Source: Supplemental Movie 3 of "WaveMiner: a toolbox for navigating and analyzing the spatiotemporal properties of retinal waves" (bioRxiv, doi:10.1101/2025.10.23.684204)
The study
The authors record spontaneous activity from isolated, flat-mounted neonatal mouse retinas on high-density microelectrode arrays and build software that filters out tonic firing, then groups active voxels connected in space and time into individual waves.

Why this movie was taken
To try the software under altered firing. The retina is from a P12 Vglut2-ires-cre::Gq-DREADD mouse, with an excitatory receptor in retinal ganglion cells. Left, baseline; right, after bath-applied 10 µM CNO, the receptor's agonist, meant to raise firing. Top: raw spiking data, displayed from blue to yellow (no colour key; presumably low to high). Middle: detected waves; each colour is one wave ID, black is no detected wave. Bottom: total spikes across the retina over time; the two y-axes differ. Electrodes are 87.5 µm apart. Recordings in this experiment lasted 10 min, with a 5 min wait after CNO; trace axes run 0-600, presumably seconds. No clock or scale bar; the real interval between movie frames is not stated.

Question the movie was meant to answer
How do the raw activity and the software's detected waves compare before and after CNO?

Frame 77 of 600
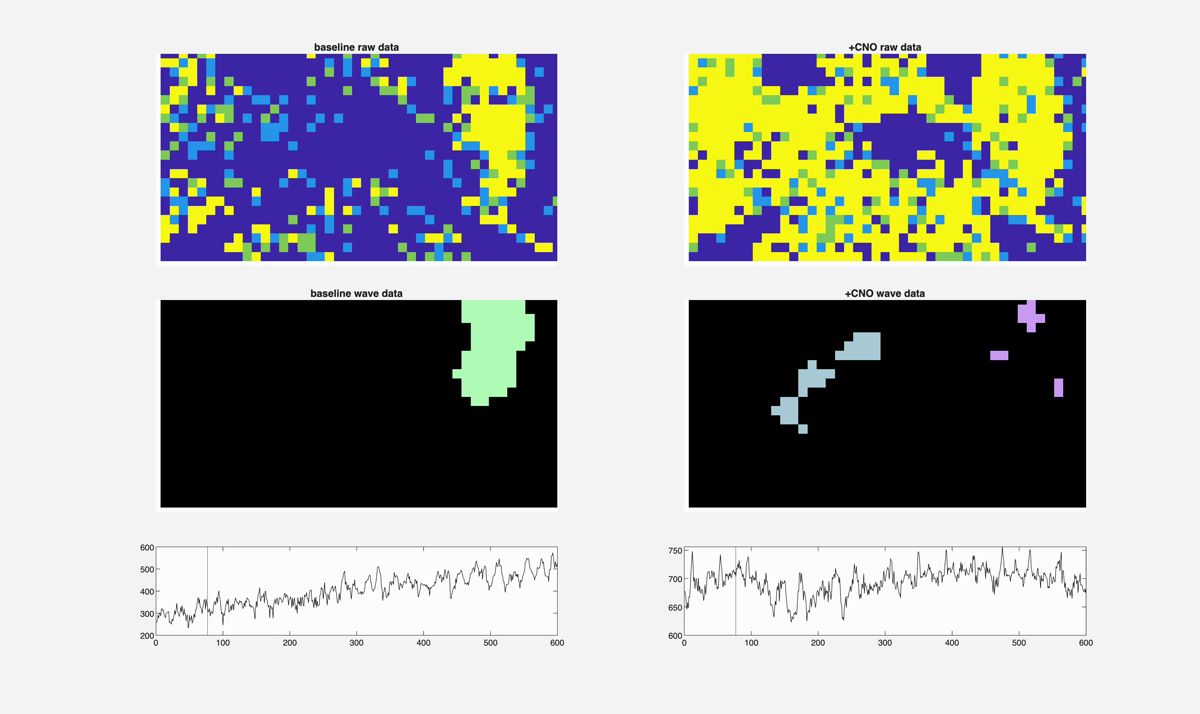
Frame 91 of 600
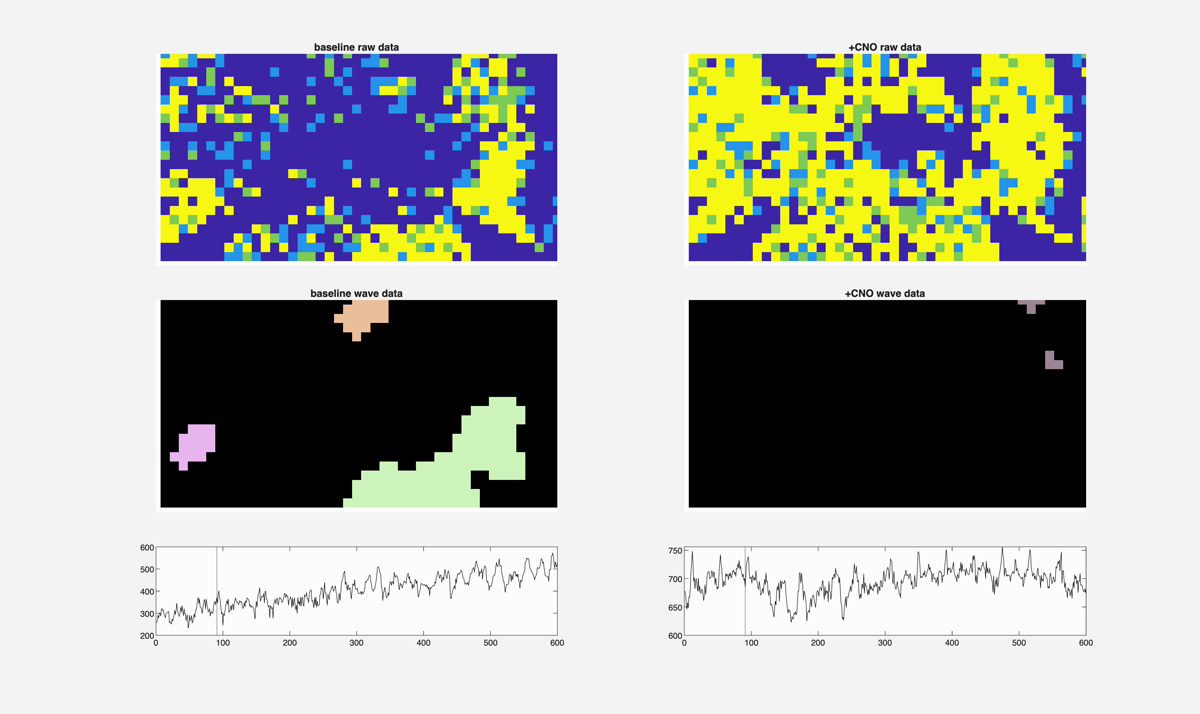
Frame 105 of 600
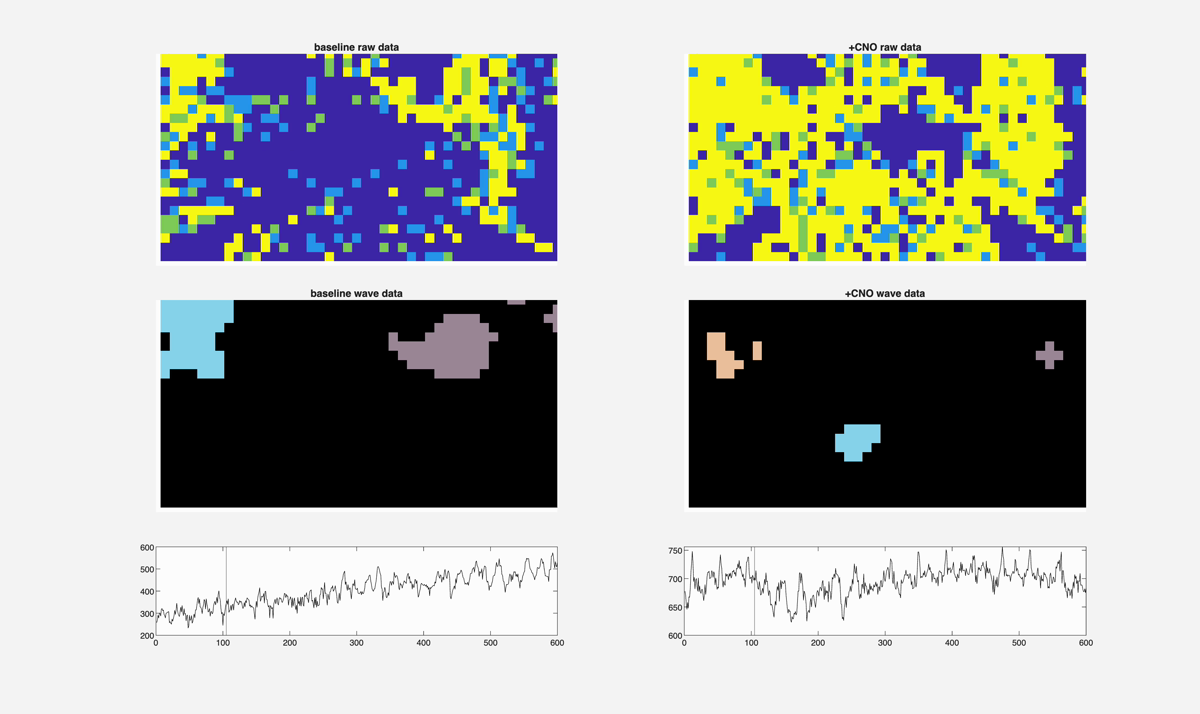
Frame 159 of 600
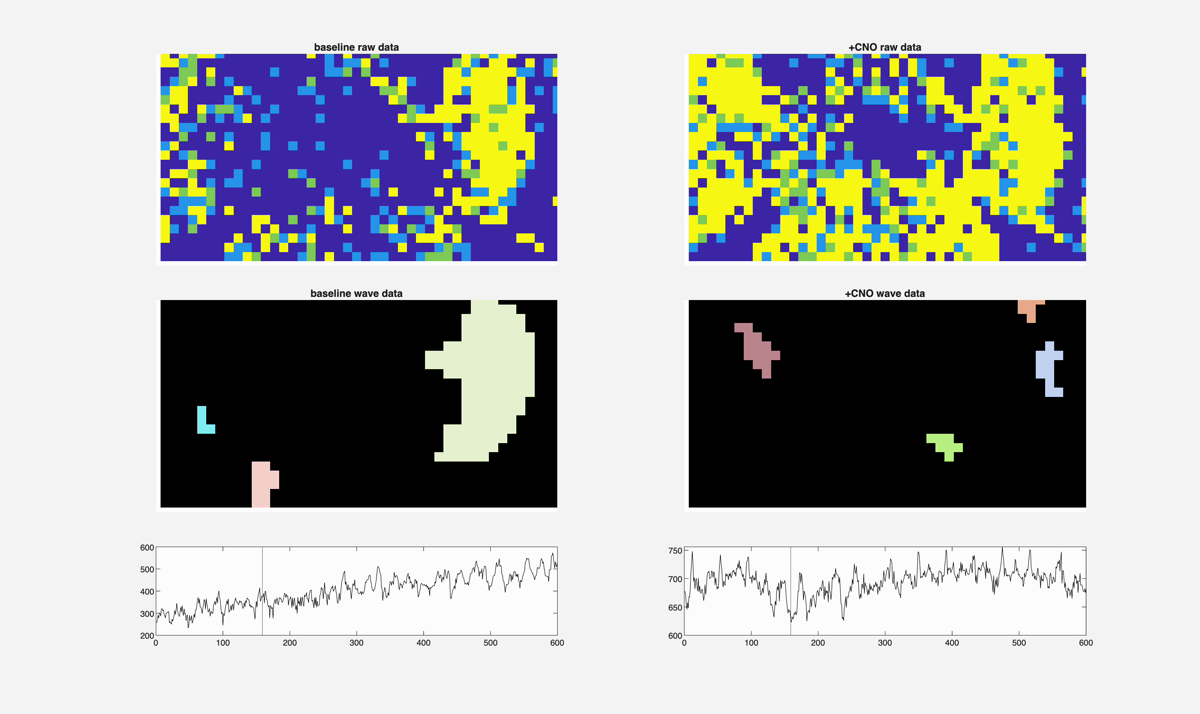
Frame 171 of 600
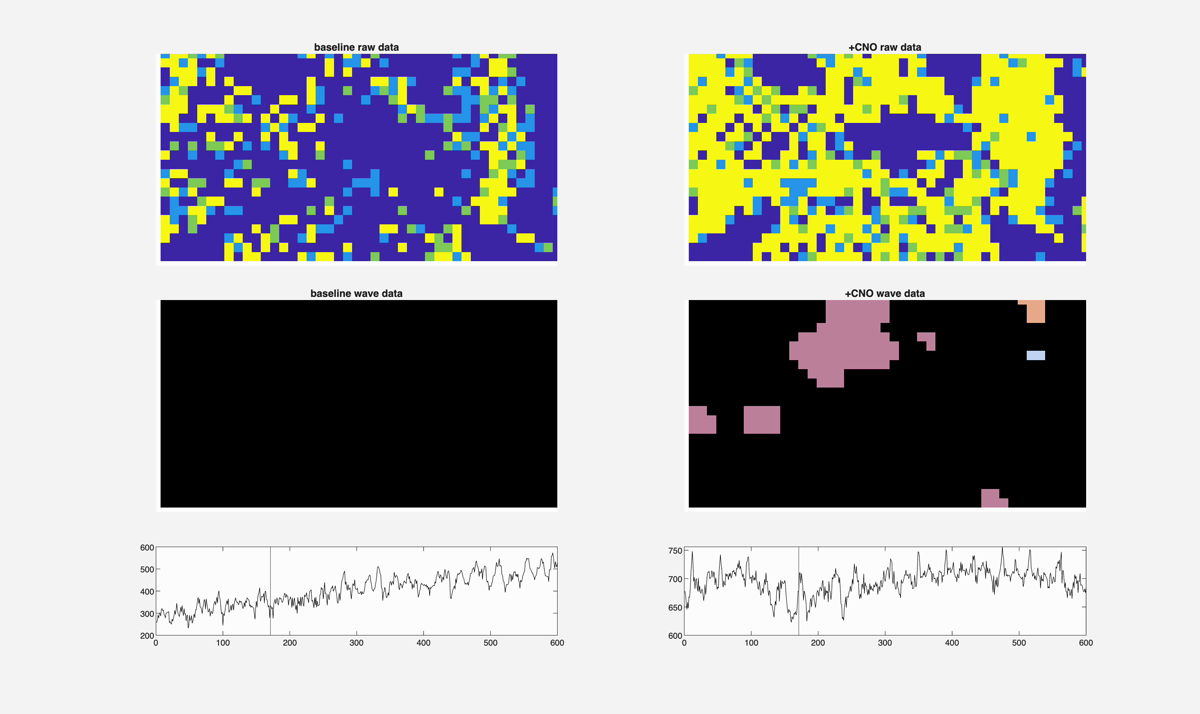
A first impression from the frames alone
CNO rises may keep one clock of about 42 frames through most of the recording. Seen: brief array-wide rises near frames 309, 350, 391, 432, 475, 516 and 562, plus earlier rises near 11 and 54, which are 43 frames apart. Stepping back from 309 by the mean late interval (about 42 frames) lands near 55 and 13, so the early rises fit the same clock across the intervening gap. Inference: a phase kept this long is unusual for wave generators, whose timing is normally irregular. It suggests a pacemaker, slow ion or metabolite cycling in driven ganglion cells, or a periodic outside input such as pump, heater or light. The middle of the recording is too noisy to show every expected beat.

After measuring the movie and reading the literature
A hidden 42-second beat in a drug-driven retina
In one young mouse retina, after a designer drug raised firing, electrodes at the right edge rose together for about five seconds roughly every 42 seconds for ten minutes (13 of 14 expected beats clear), a beat not found in the same retina before the drug, and whether the tissue or the recording rig made it is untested.

Limits first. This is one CNO recording. The cause is untested: no rig log, bare-electrode control, stopped perfusion, second CNO movie or CNO-only control was available. One frame is one second, judging by the trace axis and Methods.

The first reader saw brief rises in the CNO recording and guessed that one clock of about 42 frames ran through them, with an unreadable middle. I decoded every electrode in both raw panels. In the whole-array count the guess looks shaky: early and late peaks fit, the middle ones fall at 121, 149, 172, 226 and 253, and a 27 s component is stronger. Maps explain this. Middle peaks are local, wave-like patches on the left and upper retina; early and late ones are a thin scattered rise that also reaches the right edge.

At the right edge, where waves intrude least, 13 peaks pass 1.8 SD and all 13 lie on a 42.08 s grid; 13 of 14 expected beats pass, the one at 138 being smaller. Timing scatters by only 1.1 s around a fixed clock, against at least 6.0 s in baseline and 2.9 s in surrogates. I chose this region after seeing the maps, but an all-patch statistic also picks 42.0 s (z 6.9). Against a fully array-wide beat, only 1 of 4 column blocks shows 42 s by itself. So the clock through the middle is shown for the right edge, not for the whole array.

The averaged beat lasts about 5 s, shows no resolvable sweep, and raises 9 of 9 activity classes, by about 1.4-1.55 times in the weaker ones. Detected wave area is slightly higher at beats, and a few coincide with waves, but the 432 beat has none. A propagating wave is therefore an unlikely source.

Baseline of the same retina lacks the beat, and injected 1.3-fold beats were recovered in 8 of 8 trials. A P9 no-drug retina lacks it too. Gq drive might create it: in amygdala interneurons it gives 3.6 s bursts about every 30 s. Simultaneity and near-constant timing suit an outside input better, but that is inference, and such an input must have begun or become effective after baseline.

The paper's text, supplement and Fig 5 do not mention the beat; Fig 5A P12 +CNO, by eye, shows no obvious 42 s train. My searches found no match. Deciding tests: the other second-week CNO files, bare electrodes, spike amplitudes, and stopped perfusion.

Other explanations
1) A biological rhythm produced by Gq drive (about 30%). For: seen after CNO and not before in the same retina (1 of 1); Gq-driven amygdala PV interneurons produce 3.63 s bursts at 0.032 Hz (PMC8917207). Against: independent cells would not stay aligned across the array to about 1 s without an unseen coupling agent; near-silent electrodes also rise slightly; Fig 5A P12 +CNO, judged by eye only, shows no obvious 42 s train. Blockers and repeats not available.
2) Regular glutamatergic waves (about 6%). For: a few beats coincide with large detected waves (121 pixels at 11, 61 at 560), and mean wave area is 36-37 pixels at the beat against 22-33 before and 14-22 after. Against: no sweep; no detected wave pixels at 432.
3) Chance alignment (under 2%): 13 of 13 right-edge peaks on the grid, surrogates. The region was chosen post hoc, but the all-patch comb agrees.
4) Display, codec or splice effect (about 2%): decoding error small, and the baseline panel of the same frames has no 42 s beat.

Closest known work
Nearest opened: PMC8917207 (passages). Gq-DREADD or alpha-1A activation of amygdala PV interneurons gives 3.63 s bursts at 0.032 Hz (intervals 15-80 s), synchronous in pairs of neighbouring principal cells. Same: Gq drive, burst length, recurrence range. Differs: interneurons in brain slice, and different presynaptic interneurons give different burst trains. Left as new: a near-constant 42 s beat, alike in distant electrodes of one retina under Gq drive, if it is biological.
PMC4861735 (opened): review; glutamatergic waves arise from lateral excitatory networks without identified pacemaker cells, and propagate. No fixed clock in the part read.
PMC4256014 and PMC2098868 (abstracts only): models of wave timing from refractory cells.
PMC5119489 (abstract only): Gq-DREADD in melanopsin ganglion cells alters the ERG.
PMC8845467 (abstract only): hydrostatic pressure and retinal MEA activity; bears on a fluid-level cause, no rhythm stated.

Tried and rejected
Whole-array Fourier and harmonic scans: 42 s only suggestive, 27 s stronger. Autocorrelation: peaks at 26, 53, 82 s, none clear at 42 s. Column blocks singly: 1 of 4 at 42 s. Activity classes singly: 0.01-0.15, 0.02-1.0 and 0.15-1.0 peak at 42 s (p 0.03, under 0.002, 0.003), but 1-2.6 does not (54.3 s, p 0.15). First baseline null discarded: it mostly missed injected 1.5x beats; replaced by the comb statistic that recovers them. Silent electrodes: 42.25 s, p 0.04, with extra peaks off the grid (164, 301, 439, 453). Corner electrodes: not significant on a scan. Similar maps from beat to beat: pairwise map correlations are mostly 0-0.3, so no fixed set of electrodes is recruited. Strict clock versus drifting oscillator: interval lag-1 r -0.38, residuals curved, not settled with 14 beats. A check gave no output and was repeated; the first Movie 2 grid detection failed.

